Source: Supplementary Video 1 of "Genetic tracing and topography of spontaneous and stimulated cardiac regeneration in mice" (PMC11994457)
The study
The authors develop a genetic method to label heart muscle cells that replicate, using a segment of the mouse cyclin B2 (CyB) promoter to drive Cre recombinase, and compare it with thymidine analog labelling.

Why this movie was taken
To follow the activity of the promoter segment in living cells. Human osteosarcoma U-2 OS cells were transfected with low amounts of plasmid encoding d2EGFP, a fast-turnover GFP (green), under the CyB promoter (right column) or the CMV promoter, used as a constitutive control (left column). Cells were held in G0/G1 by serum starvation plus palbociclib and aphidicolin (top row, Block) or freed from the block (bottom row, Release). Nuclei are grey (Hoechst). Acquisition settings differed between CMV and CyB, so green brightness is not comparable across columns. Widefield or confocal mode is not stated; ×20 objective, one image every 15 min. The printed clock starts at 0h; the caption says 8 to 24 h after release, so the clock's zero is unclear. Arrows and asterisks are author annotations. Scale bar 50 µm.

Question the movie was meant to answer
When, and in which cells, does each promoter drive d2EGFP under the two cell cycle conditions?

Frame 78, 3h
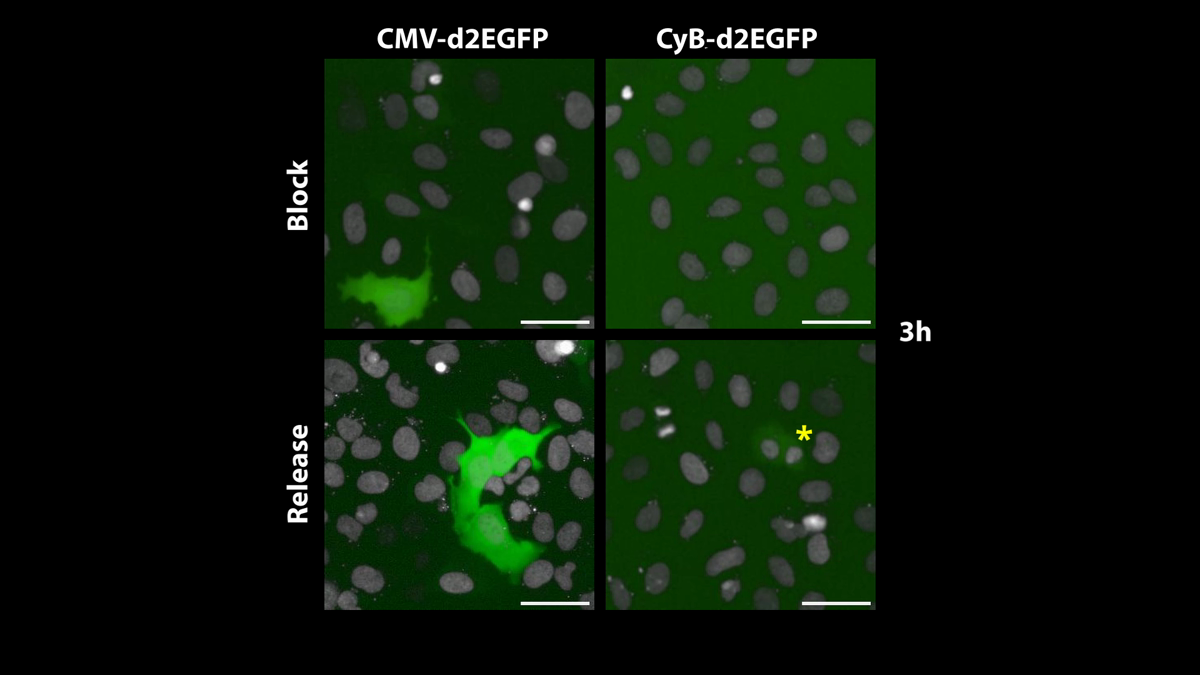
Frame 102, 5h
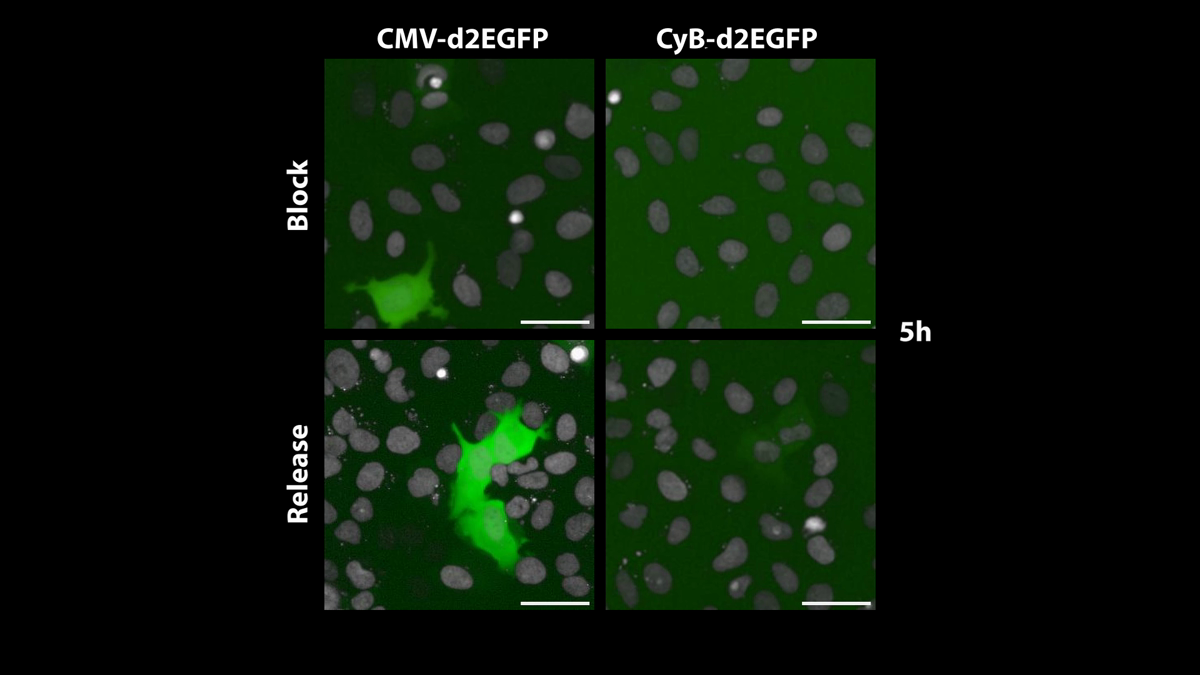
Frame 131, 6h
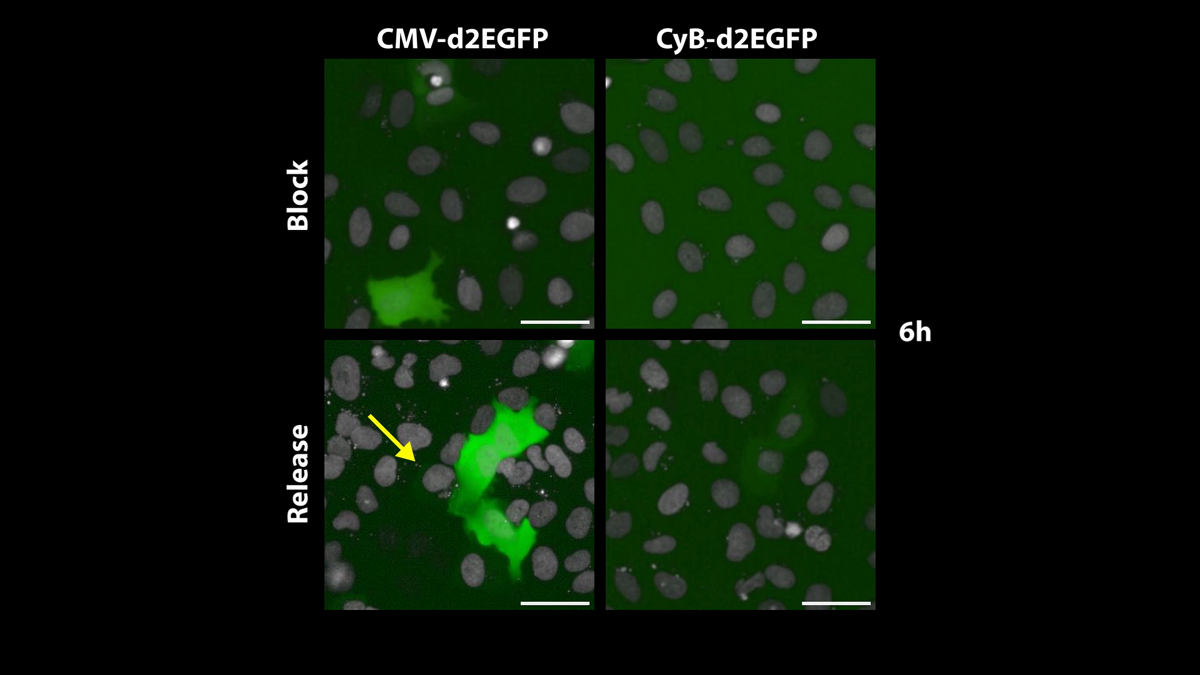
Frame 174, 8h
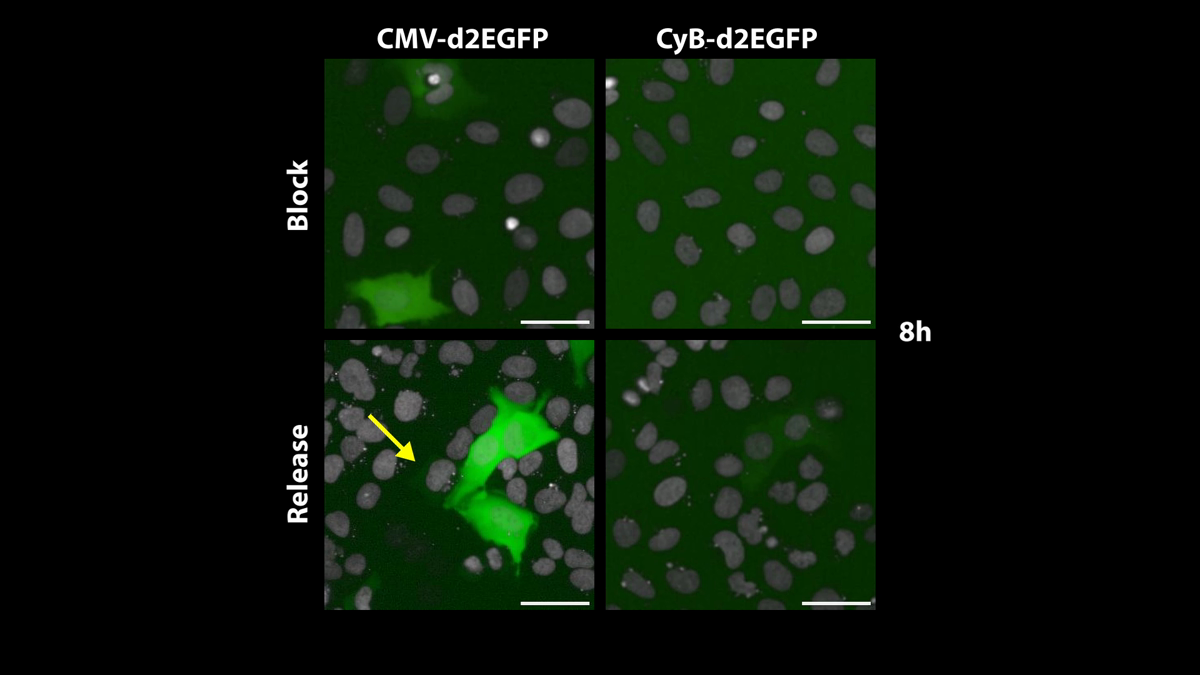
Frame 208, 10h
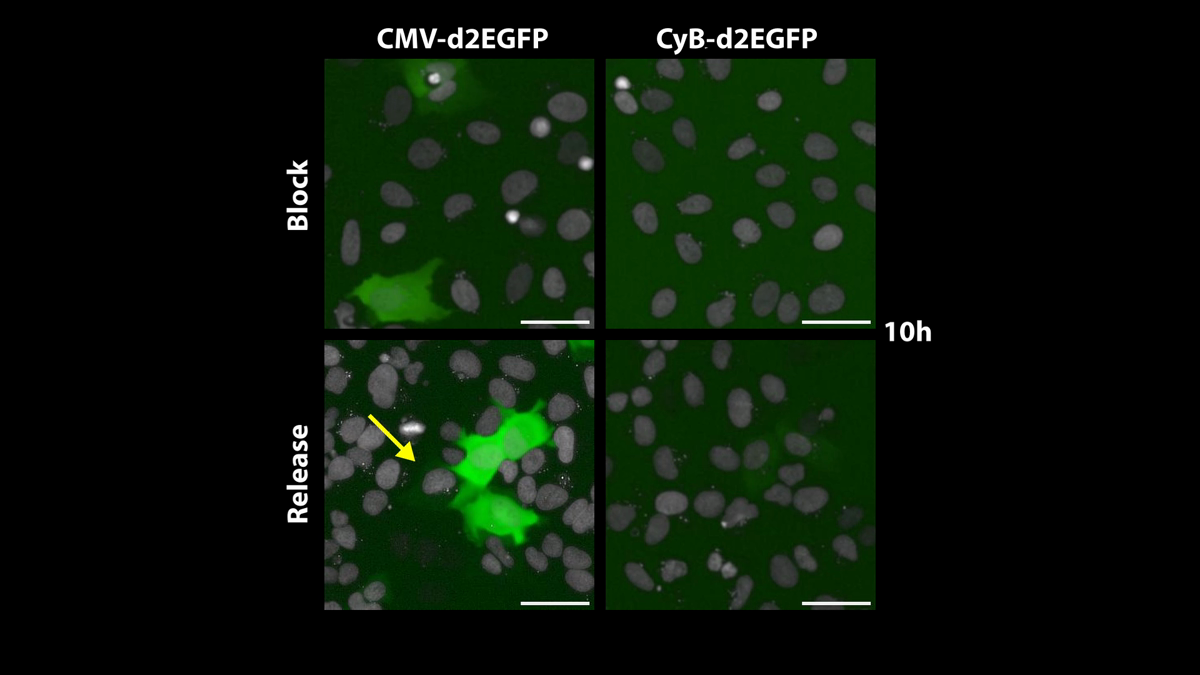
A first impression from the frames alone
CyB reporter holds for hours after division and decays late. Frames: d2EGFP appears before mitosis, passes to both daughters, and by the notes' whole-pair estimate stays near the mother's level until about 7-8h, then sinks to background by 10-11h. Established: cyclin B-type promoters are expected to be repressed in G1, and d2EGFP is short-lived. Inference: surviving mRNA, leaky early-G1 promoter activity, or slower reporter degradation keeps the pool up. If it is promoter activity, a CyB-Cre tool could still make recombinase in newborn G1 cells. This is one weak cell.

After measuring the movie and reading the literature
Division reporter lingers hours after one division
In the one reporter-positive dividing cell in this movie (1 of 1), the short-lived green signal did not start fading at division: both daughters stayed green and their combined signal stayed at or above the mother's for at least five hours, for a reason the movie cannot show.

A promoter chosen to mark entry into G2 and mitosis should, with a short-lived GFP, go dark soon after division. The paper plots GFP only up to mitosis. The movie runs on, and 1 of 1 CyB-positive lineage can be followed for 12.5 h after anaphase.

The persistence is real in that lineage. Both daughters (2 of 2) stay green. Their summed signal, after local background subtraction and nuclear masking, was 15.6k in the mother, 12.3k just after division and 20-21k from 5.5 to 8 h. Decay from the mother's level at a 2 h half-life would leave about one sixth of that at 8 h. The blocked CyB panel gives almost nothing, and no other cell in the released panel rises above noise.

When it ends is less certain. A green patch beside the upper daughter may or may not belong to it. With the patch, signal falls below the mother's level after 10 h; without it, after 8.5 h, with half-peak at 10 h. So the first reader's plateau to 7-8 h is right, while disappearance by 10-11 h is somewhat early.

The 1.5-fold rise needs caution. Rounded cells read falsely low: a constitutive CMV cell dips by about a third when round, then returns to its earlier value as two daughters. That control shows no inflation between spread mother and spread daughters, but it is one bright cell. The mean signal around the CyB nuclei holds rather than rises.

Why the signal persists is untested. Leftover reporter mRNA is the plainest account: G2/M messages would carry over into G1 unless actively cleared (PMC8806192), and this model fits well. But without the patch, transcription that stops about 4 h after anaphase fits about as well, and the daughters seem to need more synthesis than the mother. Plasmids in U2OS often switch on 2-5 h after chromosome segregation (PMC8776997), so any new transcription could be a transfection effect. Slow GFP turnover may add to it. None of these can be separated without blocking transcription or measuring the reporter's half-life.

Extended Data Fig. 2g prints this lineage with faint green daughters at t31, but no post-division curve is plotted there. What remains is a modest caution: in this lineage, a green cell was not necessarily in G2 or mitosis. For Cre tracing the consequence looks small, since recombination just before or after division marks members of the same family.

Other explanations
1. New transcription in early G1, from promoter leak or plasmid newly enclosed at telophase. For: points (a), (c), (d) above; in U2OS, plasmid expression first appears 2-5 h after chromosome segregation, median 150 min (PMC8776997), and this pair peaks at 3 h. Against: the cell was already positive, and CyB is near silent in blocked G0/G1 cells, although that is not newborn G1. About 30%.
2. Slower reporter turnover than 2 h. For: published range 2-10 h. Against: it cannot make the pool rise; a single exponential fits poorly (0.177, or 0.117 starting at 5.5 h). Alone about 10%.
3. Geometry or display. For: a rounded cell reads falsely low. The constitutive CMV cell (n=1) reads about 0.31-0.32M before rounding, 0.19-0.23M when round, and 0.31-0.34M as spread daughters. Against: spread mother to spread daughters, that control changes by only about 0-7%, so it gives no 1.5x rise. It is bright and its outline was cut by hand-set rules, so it is an imperfect control for a dim cell. In the CyB pair, the spread daughters still hold or rise from 5 to 8 h. About 15%, mainly for the size of the rise.

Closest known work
Nearest: PMC8806192 (passages opened), mRNA decay at the M-G1 transition in RPE-1. Same: G2/M messages would persist into G1 for many hours without active clearance. Differs: endogenous mRNAs, many cleared with median half-life 61 min; no promoter reporter.
PMC8776997 (passages opened): plasmid expression begins 2-5 h after chromosome segregation in HeLa and U2OS. Differs: constitutive EF1a promoter, cells negative beforehand.
PMC4705690 (passages opened): CCNB2 is a DREAM-CHR target, repressed in G0/G1. No daughter-cell reporter kinetics in what I read.
PMC6359690 (passages opened): d2EGFP half-life 2-10 h; UTRs prolong expression.
PMC5716687 (search result only).
What is left as new: only the post-division time course of this CyB-d2EGFP reporter, in one lineage. Ten searches found no such trace, which is a weak negative.

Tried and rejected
My first CMV control was wrong: the component followed in a check joined several cells, so its fall from 1.02M to 0.76-0.89M is not one cell's division. It is replaced by the single-cell cut; a check showed the merging. Cut rows before 11 h include part of the upper cell and were not used.
Disc integral scaled for coverage: same shape, noisier. Green-minus-red at mitosis: defeated by the overlay and the asterisk; it did not show the daughters' later rise (sums 5.0-7.7k at 4.5-5 h against 11-12k in the mother). Inpainted nuclei: late values inflated by crowding, apparent late half-life 4.5 h. Perinuclear mean does not show a strong rise (7.2 at 4.25 h, 6.3 at 5 h, 6.3 at 8 h, 5.3 at 10 h): concentration holds while total rises. Background fade: rejected by local subtraction and rescaling. Whole-record kinetic fits: some parameters were inactive, so only rms values are used.

